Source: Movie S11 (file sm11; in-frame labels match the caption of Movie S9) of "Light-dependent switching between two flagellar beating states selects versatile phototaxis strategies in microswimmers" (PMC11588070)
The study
The authors combine high-speed imaging and modelling to ask how this single-celled swimmer selects between swimming toward weak light and away from strong light, testing several possible mechanisms.

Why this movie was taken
It belongs to experiments in which one cell is held in place by micropipette aspiration and its flagellum is filmed while light intensity changes. Bright field, no fluorescent marker; no genetic modification or drug is mentioned. The cell has one beating flagellum at its front end, a red eyespot and green organelles. In this condition the microscope light itself is changed (high more than 5,000 lx, medium about 100 lx), so image brightness changes too. Single panel; sampled at 200 fps, replayed 10× slower; printed clock 0 to 5 s. Scale bar 20 µm.

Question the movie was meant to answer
Does the flagellar beat pattern change when light intensity is lowered, and if so how and when?

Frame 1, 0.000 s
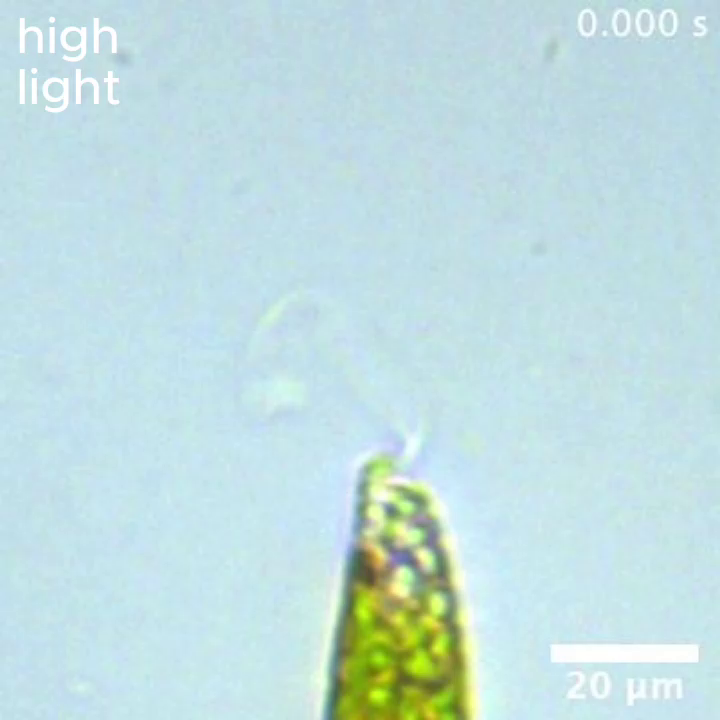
This *Euglena gracilis* cell beats a single emergent flagellum, which leaves a canal at the front tip. Dynein motors bend its axoneme, and a paraxonemal rod alongside drives those bends out of plane, giving the 'spinning lasso' (PMC8075587). In freely swimming cells the looping flagellum is described as trailing back from the front (PMC9605500) as the cell rolls. From other work, the main light sensor is a photoactivated adenylyl cyclase in the paraxonemal body, a swelling at the flagellar base. The eyespot shades this sensor periodically as the cell rolls, turning light direction into light steps. The pipette hold stops that rolling, so dimming the lamp delivers a light change directly, and the flagellum becomes the readout. Knocking down this cyclase abolished the step-up response but left a weak step-down response (PMC13024336), so the sensor for this test is less certain.

The cell is now in high light, above 5,000 lx. Its flagellum emerges at the notched tip, reaches roughly 20 µm forward on the eyespot side, then curves back in a wide arc, probably one phase of a looping beat. The pigmented eyespot lies against one flank behind the tip, with chloroplasts packed further back. One frame cannot give beat frequency or show whether this posture is sustained.

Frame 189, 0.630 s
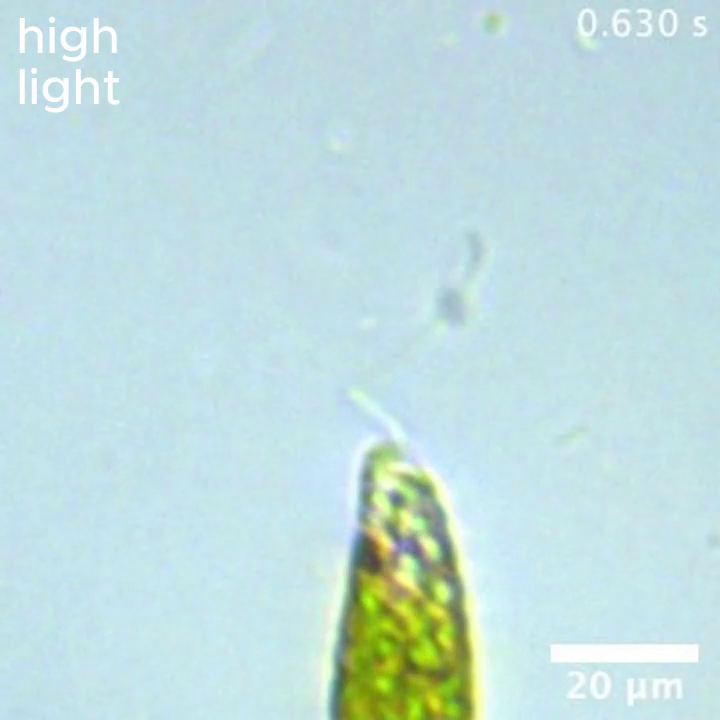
The flagellum keeps beating under unchanged high light, and its early sideways arc was one phase of a looping stroke, not a fixed posture. At 0.03-0.13 s it forms open arches and loops whose free end curls back on the eyespot side. At 0.30 and 0.34 s it makes closed loops 20-25 µm ahead of the tip. From about 0.4 s the distal part leans toward the opposite flank while the base tilts to the eyespot side, so bends of opposite sign coexist along the axoneme, as expected of dynein-driven waves. Similar shapes return roughly every 40-50 ms, a beat of about 21-23 Hz.

The flagellum therefore already makes a forward lasso, while the loop's lean changes slowly across many strokes. Parts of it fade out, and a compact spot near the free end turns bright or dark, probably as that segment passes through focus or is seen nearly end-on, which supports a three-dimensional beat.

The eyespot stays on the same flank, so the hold prevents rolling. The body jitters sideways at a steady rate near 43 Hz, about twice the flagellar rate and unmatched to its strokes, so this is probably vibration of the hold rather than a push from the beat. This variation in lean is the baseline for judging any dimming response.

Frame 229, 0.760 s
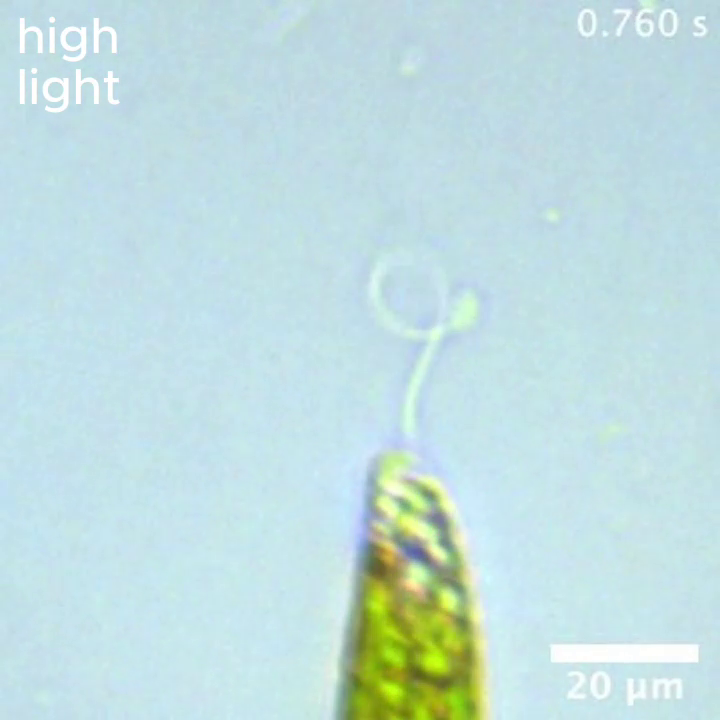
The flagellum continues its forward lasso, still in high light. At 0.760 s its shaft runs about 15 µm forward, curls through a loop roughly 10 µm across and crosses itself, so it must leave the plane. The loop alternates between lying close over the tip (0.69, 0.74 s) and extending forward (0.67, 0.72, 0.76 s), and each shape returns after about 50 ms, a 20 Hz cycle. Dynein-driven bends travelling along the flagellum, pulled out of plane by the paraxonemal rod, probably keep re-forming the loop. In the authors' film of a freely swimming cell, a lasso thrown ahead of the tip like this is the beat labelled for turning, whereas the swimming beat loops beside the front. Bright light may therefore be holding this cell in its turning beat.

The compact spot repeatedly sits near the free end, past the crossing, turning from dark to bright. A segment seen end-on or out of focus, or a swollen or tightly curled tip, would each explain it.

The front jitters and drifts in and out of focus at the same steady rate as before, while the eyespot keeps its flank, so vibration of the hold remains the likelier cause than recoil.

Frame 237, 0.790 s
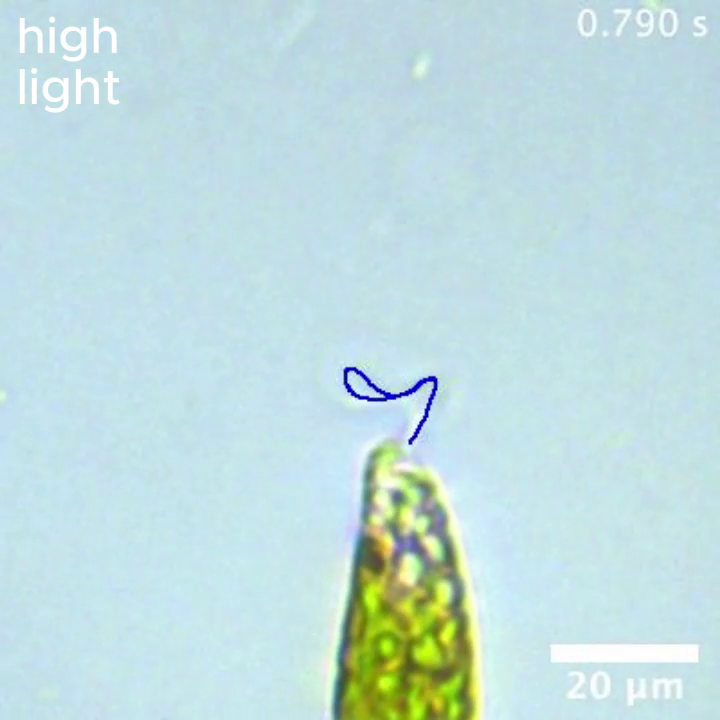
Still in high light, the flagellum sends bends outward from its base, and this carries the lasso from its forward reach back over the cell tip. From 0.770 s the line is the authors' trace laid over the flagellum, not a change in the cell. At 0.770 s the loop reaches almost 30 µm ahead while a new bend toward the eyespot side begins about 2 µm from the base. That bend lies near 4 µm at 0.780 s and 9 µm at 0.790 s, when the outer part folds across the tip and forward reach falls to about 10 µm. In projection that is a few hundred µm per second. Dynein activity probably switches progressively along the axoneme to drive it.

The loop lay close to the tip at 0.69, 0.74 and now 0.79 s, and steps of 10 ms make a cycle near 20 Hz more secure. The trace covers the flagellar tip, so the end-spot question stays open.

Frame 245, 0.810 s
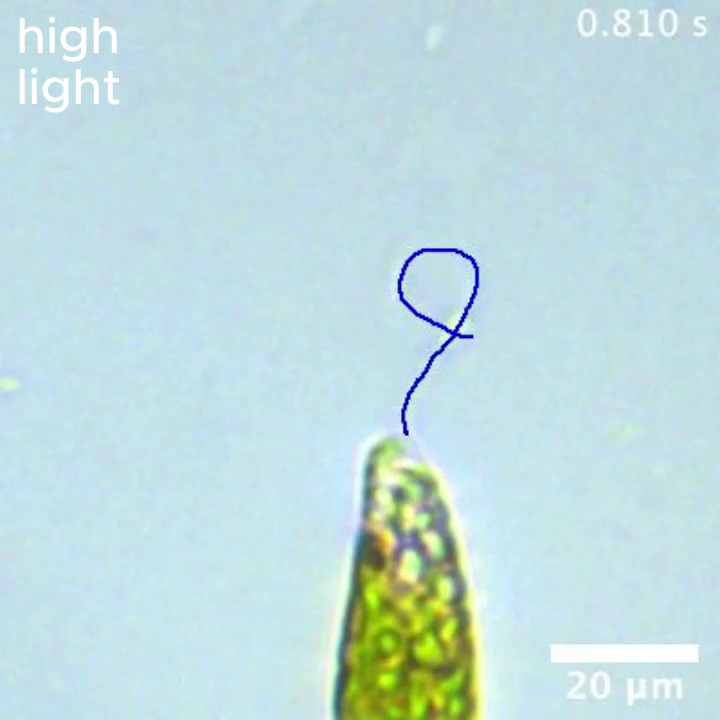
Still in high light, the flagellum unfolds from over the tip into its forward lasso, completing the other half of the stroke seen at 0.790 s. Its forward reach grows from about 10 to 16 to 25 µm at 0.790, 0.800 and 0.810 s, as the bend toward the eyespot side travels outward and opens into a loop 11-12 µm across. Nearer the base, the shaft now curves the opposite way, away from the eyespot side, about 3 µm from where it emerges. Dynein activity has probably switched sides there, starting the next bend.

The traced length rises from roughly 35 to over 50 µm. Since an axoneme does not stretch this way, the folded flagellum was probably tilted well out of the plane, although an incomplete trace could contribute.

At 0.800 s the whole visible cell shifts about 2 µm away from the eyespot side and then returns. Steps of this size occur throughout at about 43 Hz, so vibration of the hold explains it without recoil. The near-20 Hz estimate still fits, but this interval is less than one full cycle.

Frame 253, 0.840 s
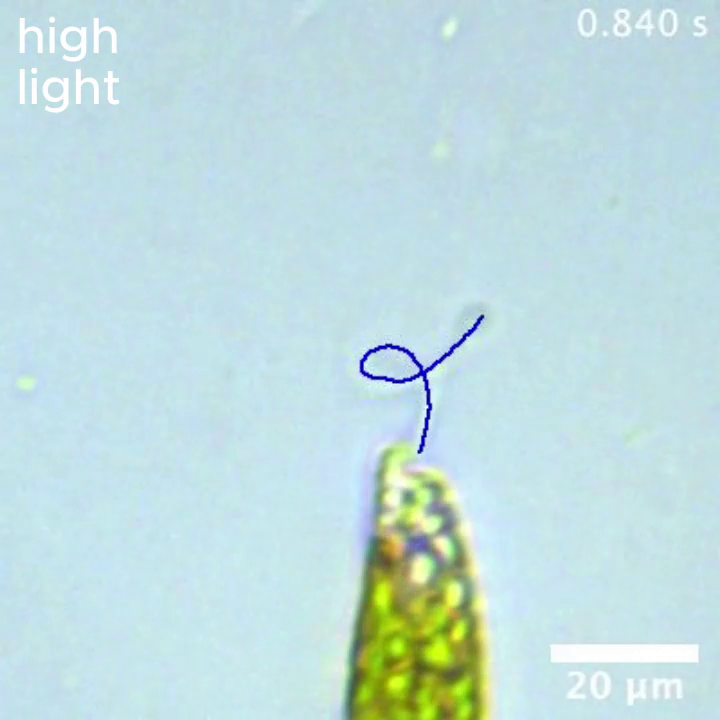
Still in high light, the flagellum replaces one lasso with another: the loop is a transient product of each bend, not a fixed coil. By 0.820 s the old loop reaches about 32 µm forward, then narrows to a hairpin near the free end at 0.830 s. By 0.840 s the end points forward, away from the eyespot side. Meanwhile, the bend bulging toward the eyespot side moves from about 4 µm along the shaft at 0.810 s to roughly 11 µm at 0.830 s. It then probably forms the new loop, 8 µm wide and curled in the same projected sense. Repeated dynein switching near the base, plus built-in curvature, could explain this.

Forward reach peaks recur at 0.770 and 0.820 s, strengthening the near-20 Hz estimate, but forward reach stays near 18 µm at 0.840 s rather than 10 µm, so strokes vary before dimming.

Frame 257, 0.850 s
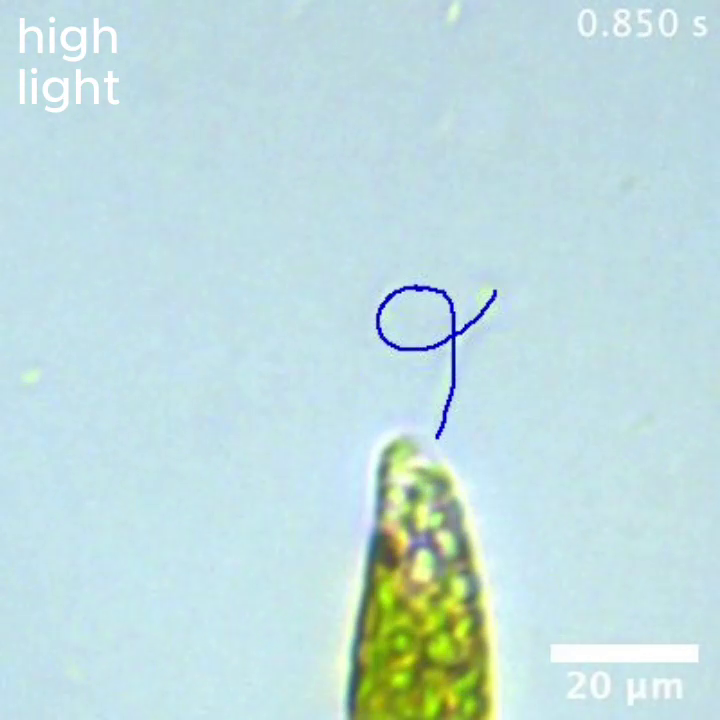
Still in high light, the flagellum is opening the loop it had just formed, the same part of the stroke seen one estimated cycle earlier at 0.800 s. The loop grows from about 8 × 5 to 10 × 9 µm and its crossing moves from roughly 11 to 14 µm along the shaft, while the free end beyond it shortens from about 11 to 8 µm. The bend is therefore probably travelling outward and feeding more axoneme into the loop, driven by progressive dynein switching, although a change in tilt could also enlarge it. Forward reach rises only from about 18 to 20 µm, so the stroke mostly widens here.

The spot at the free end changes from dark to bright, so the tip probably crosses focus, as expected of a three-dimensional beat.

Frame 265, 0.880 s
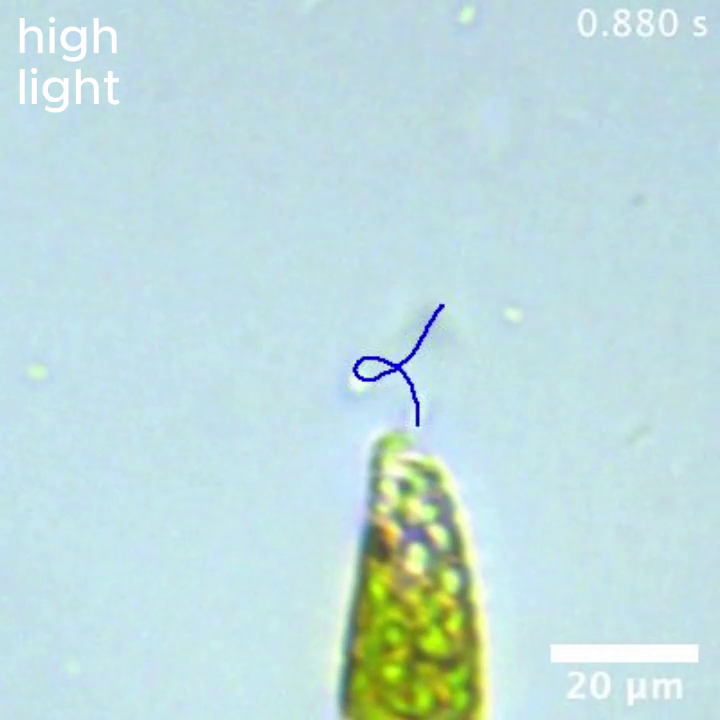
Still in high light, the flagellum completes another stroke and swaps its open lasso for a new, tighter one. As the old loop travels outward, the free end beyond its crossing shortens from about 8 to 5 to 2 µm, and forward reach peaks near 28 µm at 0.870 s. Meanwhile, a fresh bend toward the eyespot side moves from roughly 5 to 7.5 µm along the shaft between 0.860 and 0.870 s. By 0.880 s that bend has probably become the new loop, about 6 × 3 µm, while the old one has unwound into a forward-pointing end; the handover itself falls between views.

Reach peaks at 0.770, 0.820 and 0.870 s support a near-20 Hz beat, probably set by repeated dynein switching near the base. Traced length drops from over 50 to about 35 µm, as in the fold at 0.790 s, again suggesting tilt out of plane. A bright spot now sits by the loop's outer turn, away from the free end, favouring a defocused or end-on segment over a swollen tip.

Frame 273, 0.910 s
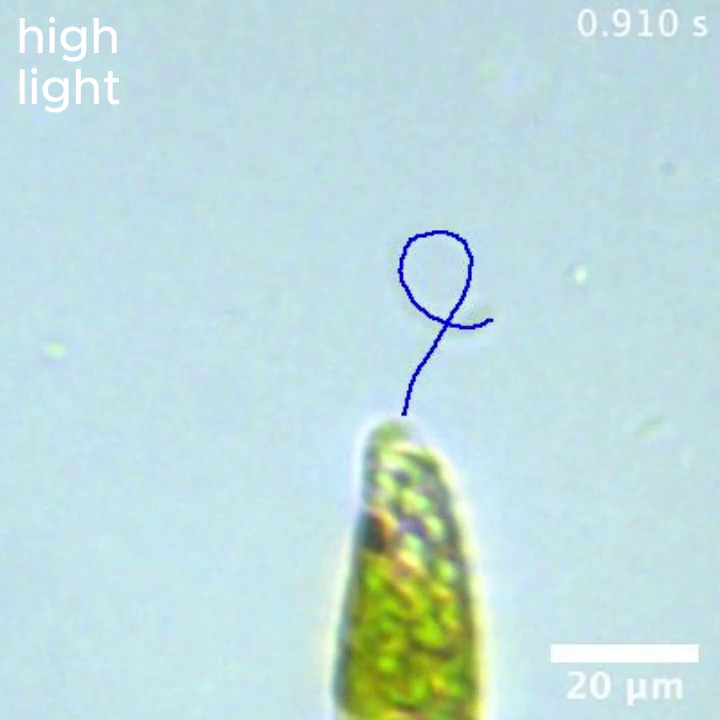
Still in high light, the flagellum repeats the opening half of its stroke almost exactly one estimated cycle after the last. The small loop beside the tip grows from about 6 × 3 to 10 × 12 µm and swings forward, while its crossing moves from roughly 8 to 14 µm along the shaft and forward reach rises from about 16 to 25 µm. At 0.900 s, loop size, crossing and reach nearly match those at 0.850 s. By 0.910 s a fresh bend bulges toward the eyespot side about 5 µm from the base, as at 0.860 s. This 50 ms recurrence of shape, not just reach, strengthens the near-20 Hz estimate and suggests regular dynein switching near the base.

A particle beside the flagellum, if the same one throughout, moves about 11 µm sideways and forward, while more distant ones move less. The beat is therefore probably stirring nearby fluid, though this brief motion does not show net thrust.

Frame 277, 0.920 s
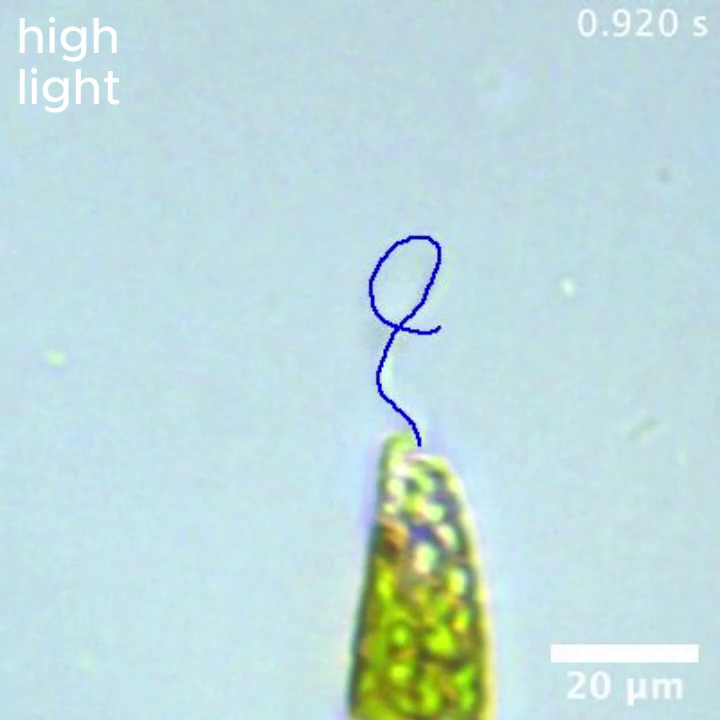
Still in high light, the flagellum again drives its lasso to full forward reach while the next stroke builds nearer the base. The bend toward the eyespot side moves from about 5 to 9-10 µm along the shaft, and the shaft now curves the opposite way about 3 µm out, probably because dynein activity has switched sides there. Reach is 26-28 µm, close to the 0.870 s peak and adding another 50 ms interval to the near-20 Hz rhythm. Strokes still differ: the loop stays about 9 × 12 µm with a 6 µm free end, whereas only about 2 µm remained free at 0.870 s.

As the loop sweeps toward the eyespot side, the body moves about 2 µm the other way while distant particles do not follow. This looks like recoil, but equal jumps recur at about 43 Hz whatever the flagellum is doing, so vibration of the pipette, which particles in the water would not share, is the better explanation.

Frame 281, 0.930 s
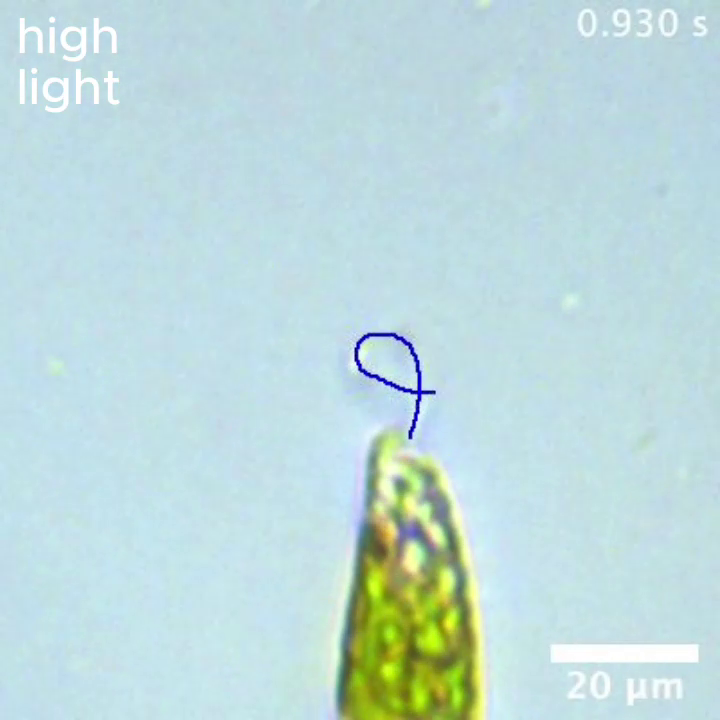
In high light, with no more than a trace of dimming, the flagellum has swapped its long forward lasso for a compact loop close over the tip, the same part of the stroke seen at 0.880 s. Forward reach falls from about 28 to 14 µm. The crossing moves back to roughly 6.5 µm along the shaft, with a 9 × 8 µm loop curled in the same sense. Because this crossing is nearer the base, a new bend has probably made the loop, while dynein switching carries the old one off the end; the handover falls between views. Traced length drops from over 50 to about 35 µm, again suggesting out-of-plane tilt or a lost end. Only 2 µm is traced beyond the crossing, so the fold recurs after roughly 50 ms but not in identical form.

The body returns over 1 µm toward the eyespot side without the distant particles, as expected of a vibrating pipette. That motion hides any thrust, so relative movement of cell and particles over one interval cannot show whether this stroke pulls.

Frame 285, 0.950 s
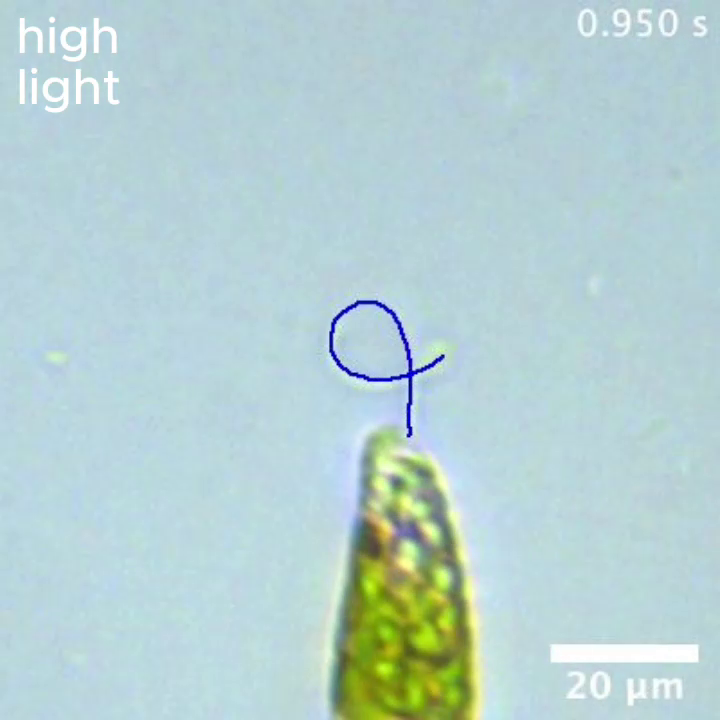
The flagellum finishes folding and begins reopening its lasso just as the light starts to fall: the field is about 4% darker at 0.940 s and 6% darker at 0.950 s, though still labelled high. The loop first flattens close over the tip, from about 8 × 8 to 12 × 7 µm, as forward reach drops from 14 to 10 µm at 0.940 s. It then opens to 11 × 11 µm and reach recovers to 18 µm. The free end beyond the crossing lengthens from about 2 to 5 µm and traced length rises from roughly 35 to 47 µm, so the axoneme is probably tilting back into the plane as dynein-driven bends travel outward.

At 0.950 s the crossing is only 8 µm along the shaft, against about 14 µm at 0.900 s, so stroke timing or shape has shifted. Only 10-20 ms after the light began to fall, ordinary variation between strokes is a likelier cause than a light response. A bright spot beside the free end reopens the tip-spot question.

The body swings about 2 µm away from the eyespot side and back, within the steady vibration of the hold.

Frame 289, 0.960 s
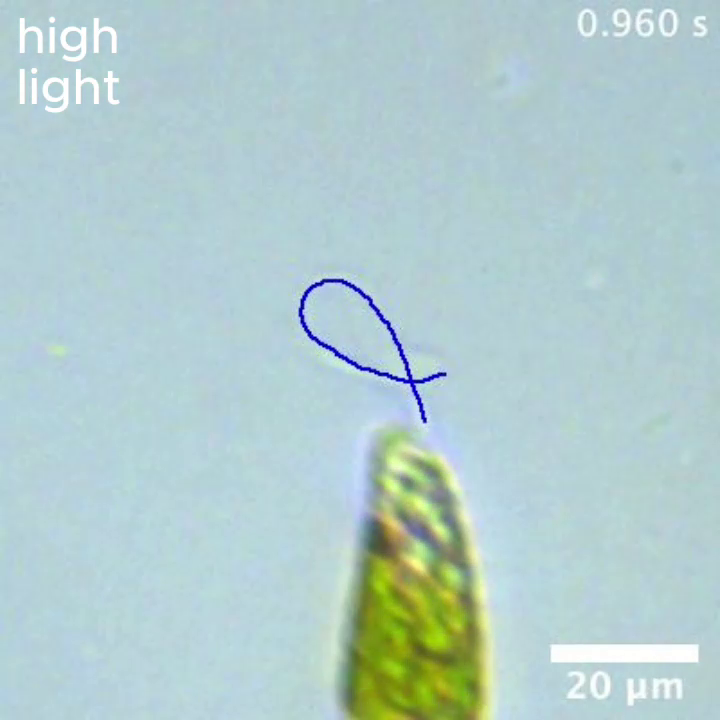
The flagellum swings its lasso toward the eyespot side instead of throwing it far forward, so this stroke departs further from the last. The loop stretches from about 11 × 11 to 18 × 8 µm. Forward reach stays near 19 µm, against 25 µm one estimated cycle earlier, and the fresh bend seen about 5 µm from the base then is not evident. The light is now about 8% down after roughly 30 ms of falling, so this may be ordinary variation or the earliest hint of a response; one stroke cannot separate them. The next bend may be late, or hidden by a different beat plane, so the 50 ms rhythm is not exact from stroke to stroke.

Traced length rises from about 47 to 53 µm, mostly within the loop, suggesting more of the axoneme now lies in the plane. The crossing seems to approach the base, but the trace starts about 2 µm further forward relative to the body, which probably explains most of that.

The body's shift of about 1.5 µm and its smeared interior match the continuing vibration and focus change of the hold, so they do not report flagellar force.

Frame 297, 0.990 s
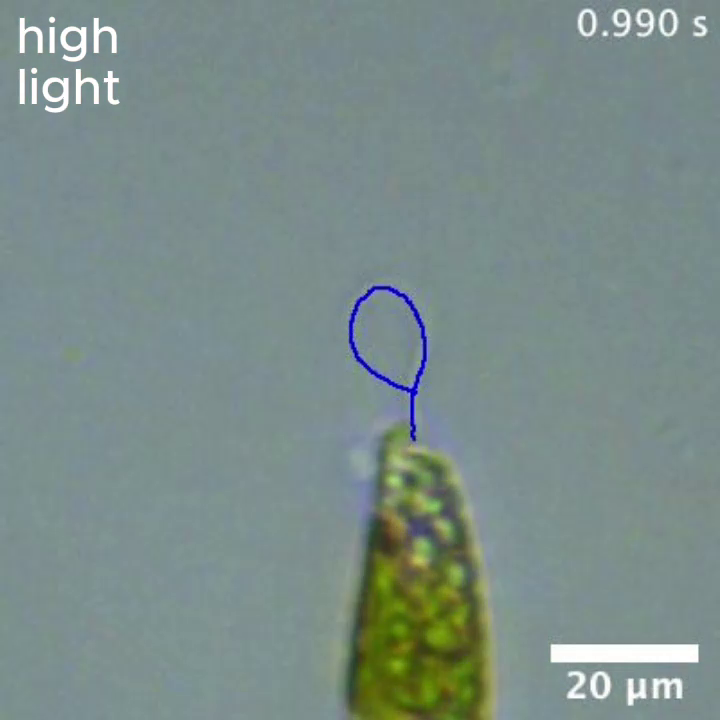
The flagellum keeps beating as the lamp drops steeply, although the label still reads high light. The fall began slowly at about 0.93-0.94 s; the field is some 13% darker by 0.970 s, 28% by 0.980 s and nearly 40% by 0.990 s, so the cell receives a ramp, not an instant step.

The lasso collapses from about 18 × 8 to 11 × 6 µm by 0.970 s. Forward reach falls from 19 to 14 and then 12 µm, before the loop reopens to about 10 × 14 µm and reach recovers to 19-21 µm. Dynein-driven bending evidently continues. The far-forward throws above 25 µm have not returned, but two strokes are too few to call a light response; signalling to the axoneme may take longer.

This stroke skipped the far-forward throw, and its fold came about 40 ms after the deep fold at 0.940 s, so the cycle is slightly shorter than before rather than late.

No free end is traced at 0.990 s. A pale spot on the eyespot flank from 0.980 s may be an untraced distal segment, or a particle.

